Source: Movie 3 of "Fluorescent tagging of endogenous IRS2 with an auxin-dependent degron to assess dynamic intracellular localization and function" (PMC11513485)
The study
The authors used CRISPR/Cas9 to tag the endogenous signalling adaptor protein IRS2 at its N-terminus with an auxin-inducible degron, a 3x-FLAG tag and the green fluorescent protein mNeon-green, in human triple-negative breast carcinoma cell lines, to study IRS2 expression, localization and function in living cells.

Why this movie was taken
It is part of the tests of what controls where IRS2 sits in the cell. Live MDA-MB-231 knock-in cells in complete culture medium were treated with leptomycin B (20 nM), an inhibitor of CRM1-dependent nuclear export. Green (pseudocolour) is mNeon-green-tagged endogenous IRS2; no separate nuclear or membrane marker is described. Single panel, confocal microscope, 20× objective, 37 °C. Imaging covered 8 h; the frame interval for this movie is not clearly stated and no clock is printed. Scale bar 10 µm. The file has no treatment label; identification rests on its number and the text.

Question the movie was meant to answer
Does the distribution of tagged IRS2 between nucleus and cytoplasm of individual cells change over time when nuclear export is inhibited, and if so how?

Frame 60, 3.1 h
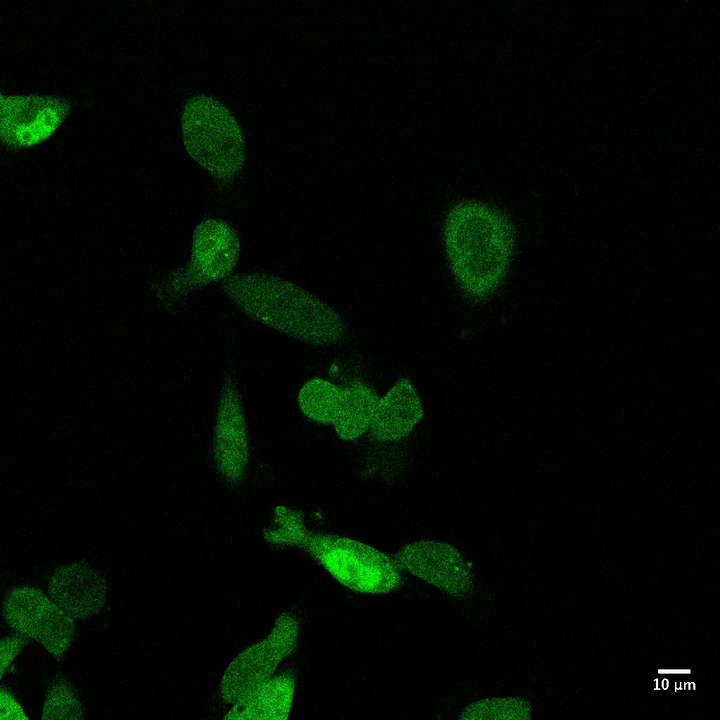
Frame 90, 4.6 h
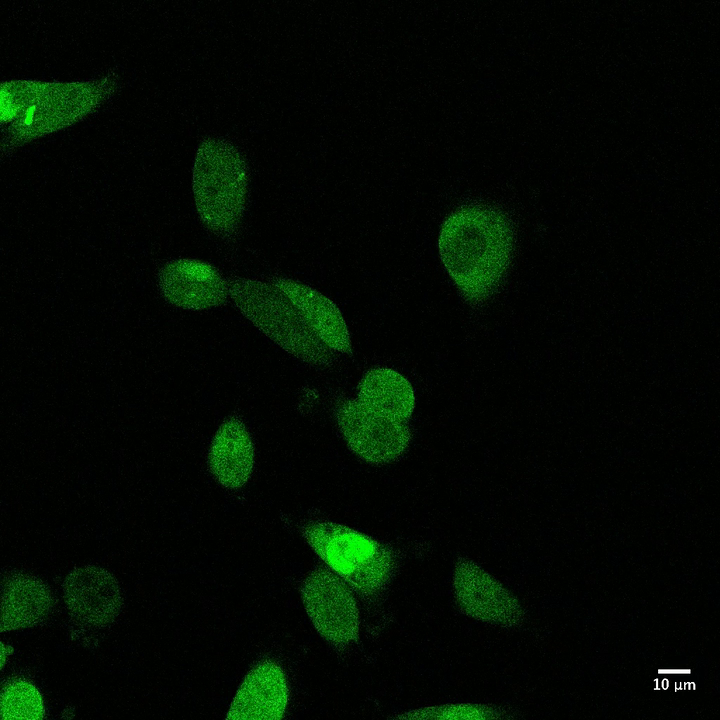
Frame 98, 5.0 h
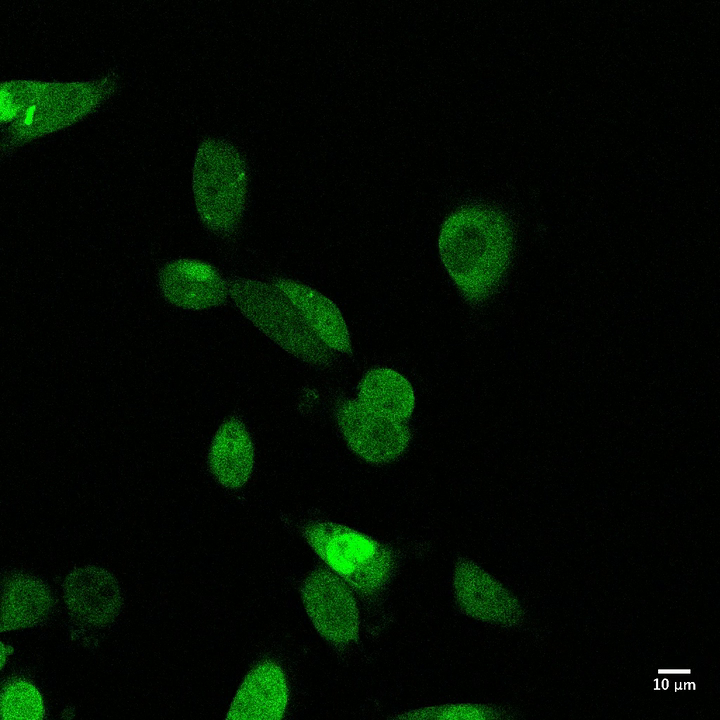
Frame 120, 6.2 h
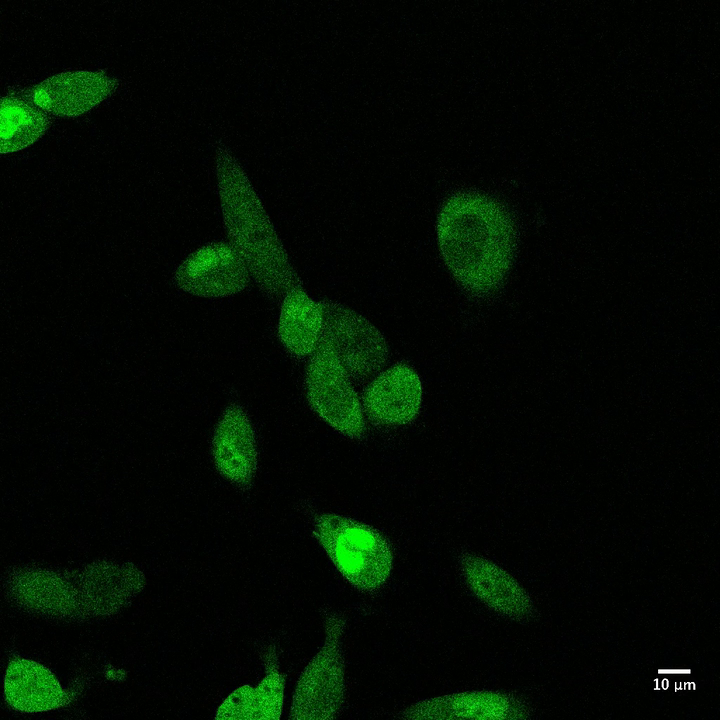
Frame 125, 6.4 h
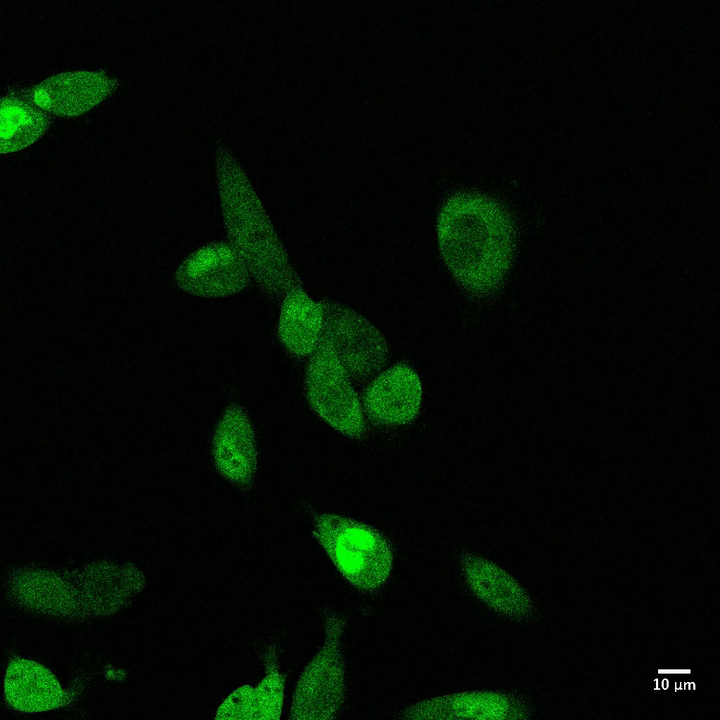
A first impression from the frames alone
Cells cross to nuclear IRS2 excess one after another, not together. Seen: nuclear-type excess is clear in the brightest cell and the small tailed cell at 3.1 h, in the former spindle-shaped cell only by 6.2 h, and in a central-cluster cell only at 7.7 h after it looked nearly even at 6.4 h. Expected: uniform loss of CRM1 export with constant import should make all nuclei fill along similar curves. Inference: staggered onset suggests import or release from cytoplasmic anchors is gated separately in each cell, for example by cell-cycle stage, IGF/insulin receptor activity or phosphorylation. Changing optical section and uncertain identities in the cluster are the main alternatives.

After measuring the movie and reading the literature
Nuclei fill unequally; separate start signals not shown
With nuclear export blocked, tagged IRS2 becomes nuclear sooner in some cells than in others, but the movie holds only six real images, the paper already plots this spread for seven cells, and all seven have risen by the first plotted time, so different speeds and end levels explain it at least as well as separate start signals.

The controls that would decide this are missing: no vehicle movie, no nuclear marker or z-stack, no reporter of CRM1 block or cell cycle. What can be shown is narrower.

Leptomycin B blocks CRM1 export, so IRS2 should build up in nuclei. The first reader saw cells turn nuclear one after another and inferred that each gates entry separately. The unequal order is largely real; the inference is not supported.

The 179 frames are six images. Matching by eye to Fig 4B puts images 1, 3 and 5 at 0, 4 and 8 h, so the step is about 2 h, the last image is probably about 10 h, and the hours in the finding are wrong.

All 4 of 4 named cells end with nuclear excess: two by image 3 (N/C about 1.8), the former spindle rising 1.16, 1.43, 1.95 over images 4-6, and a cluster cell going 0.88 to 1.75 between images 5 and 6. In 0 of 4 can the start be timed, because no nucleus is outlined early or identity is uncertain. Two other cells have outlined nuclei from image 1; 2 of 2 rise in the first interval, and one then stays near 0.75. Image 2 is the softest image, so part of that rise may be blur.

The paper's own traces are the better evidence. In Fig 4B, 7 of 7 cells are higher at 4 h than at 0 h. One was above 1 before imaging, one crosses by 4 h, four by 8 h, one never. Unequal crossing therefore does not need separate start signals. A no-delay import calculation comes close for the slow group but fails for the fast, top-starting, flat and slowest cells, so end levels differ too and late acceleration remains possible in some cells. In Movie 1, without leptomycin B, crossings are also unequal; 3 of 4 cells measured there rise in the first interval and 1 of 4 does not, which counts against a universal immediate start. Fig 4C, a larger untracked sample, shows fewer late cells.

Seen: unequal filling. Inferred: differing rates and plateaus, about 60% likely. Untested: their cause, whether import, anchoring, residual export or optical section.

The nearest known paper is the source itself, which plots the spread without discussing it and leaves import and retention open in its Discussion. Seven title-and-abstract searches found nothing closer. Little is left as new. Verdict: ordinary cell-to-cell variation, already plotted, seen through coarse sampling.

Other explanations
1. Optical section and shape change. About 15% as the whole story, likely as a contributor. FOR: single plane, no nuclear marker; spindle nucleus appears as the cell shortens; cluster cell changes shape as it jumps; ratios also fall (brightest 2.58 to 1.94; Movie 1 right cell 3.15 to 1.50); sharpness varies. AGAINST: brightest and tailed cells keep excess in 4 of 4 images.
2. Separate gating of import or anchoring per cell. About 12%. FOR: cluster cell, Fig 4B's slowest riser, the late step of the top cell, and Movie 1's upper-right cell. AGAINST: 7 of 7 plotted cells have risen by 4 h; no reporter of cycle, receptor or phosphorylation.
3. Incomplete or uneven CRM1 block. About 13%. FOR: one cell stays near 0.75. AGAINST: none available; untested.
4. IRS2 amount per cell. FOR: the brightest cell is among the earliest. AGAINST: the equally early tailed cell is about half as bright (nuclear 104 against 197). Not separable with these numbers.
5. Mistaken identity over about 2 h gaps. Possible for the tailed cell before image 3 and the cluster cell. AGAINST as whole story: Fig 4B's authors tracked seven cells and plot the same spread.

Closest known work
PMC11513485 (source, opened): same field; single-cell traces already plotted; unequal timing not discussed. Nothing is left as new except noting that spread, the six-image content and the likely 10 h last image.
PMC6250434 (opened, passages only): FIH, separate import and leptomycin-sensitive export; fixed-cell staining; no single-cell timing in passages read.
PMC8143631 (opened, passages only): IRS2 abundance controlled by APC/C; no nuclear transport kinetics in passages read.
PMC6451007 (not opened, abstract): leptomycin B makes GFP-tagged cargo accumulate; no timing in abstract.
Seven searches gave no paper on asynchronous IRS2 entry; they match titles and abstracts only.

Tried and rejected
179 frames as a time series (six images). Timing onset in the brightest and spindle cells from image 1 (nucleus not outlined; spindle taper gives false 1.65-2.3). Import-only model as full account (fits the slow group only). Global gain or bleaching: field mean 8.4 to 10.9 to 10.5 cannot reorder within-cell ratios. Saturation: at most 0.1% of pixels above 250, could clip the brightest nuclei only. Field focus: sharpness lowest at image 2 and no monotonic match to crossings; not rejected as contributor to the first rise. Brightness as predictor: too few cells. Earlier draft said 'six searches' and 'responds at once'; corrected to seven, and narrowed to the counts given.

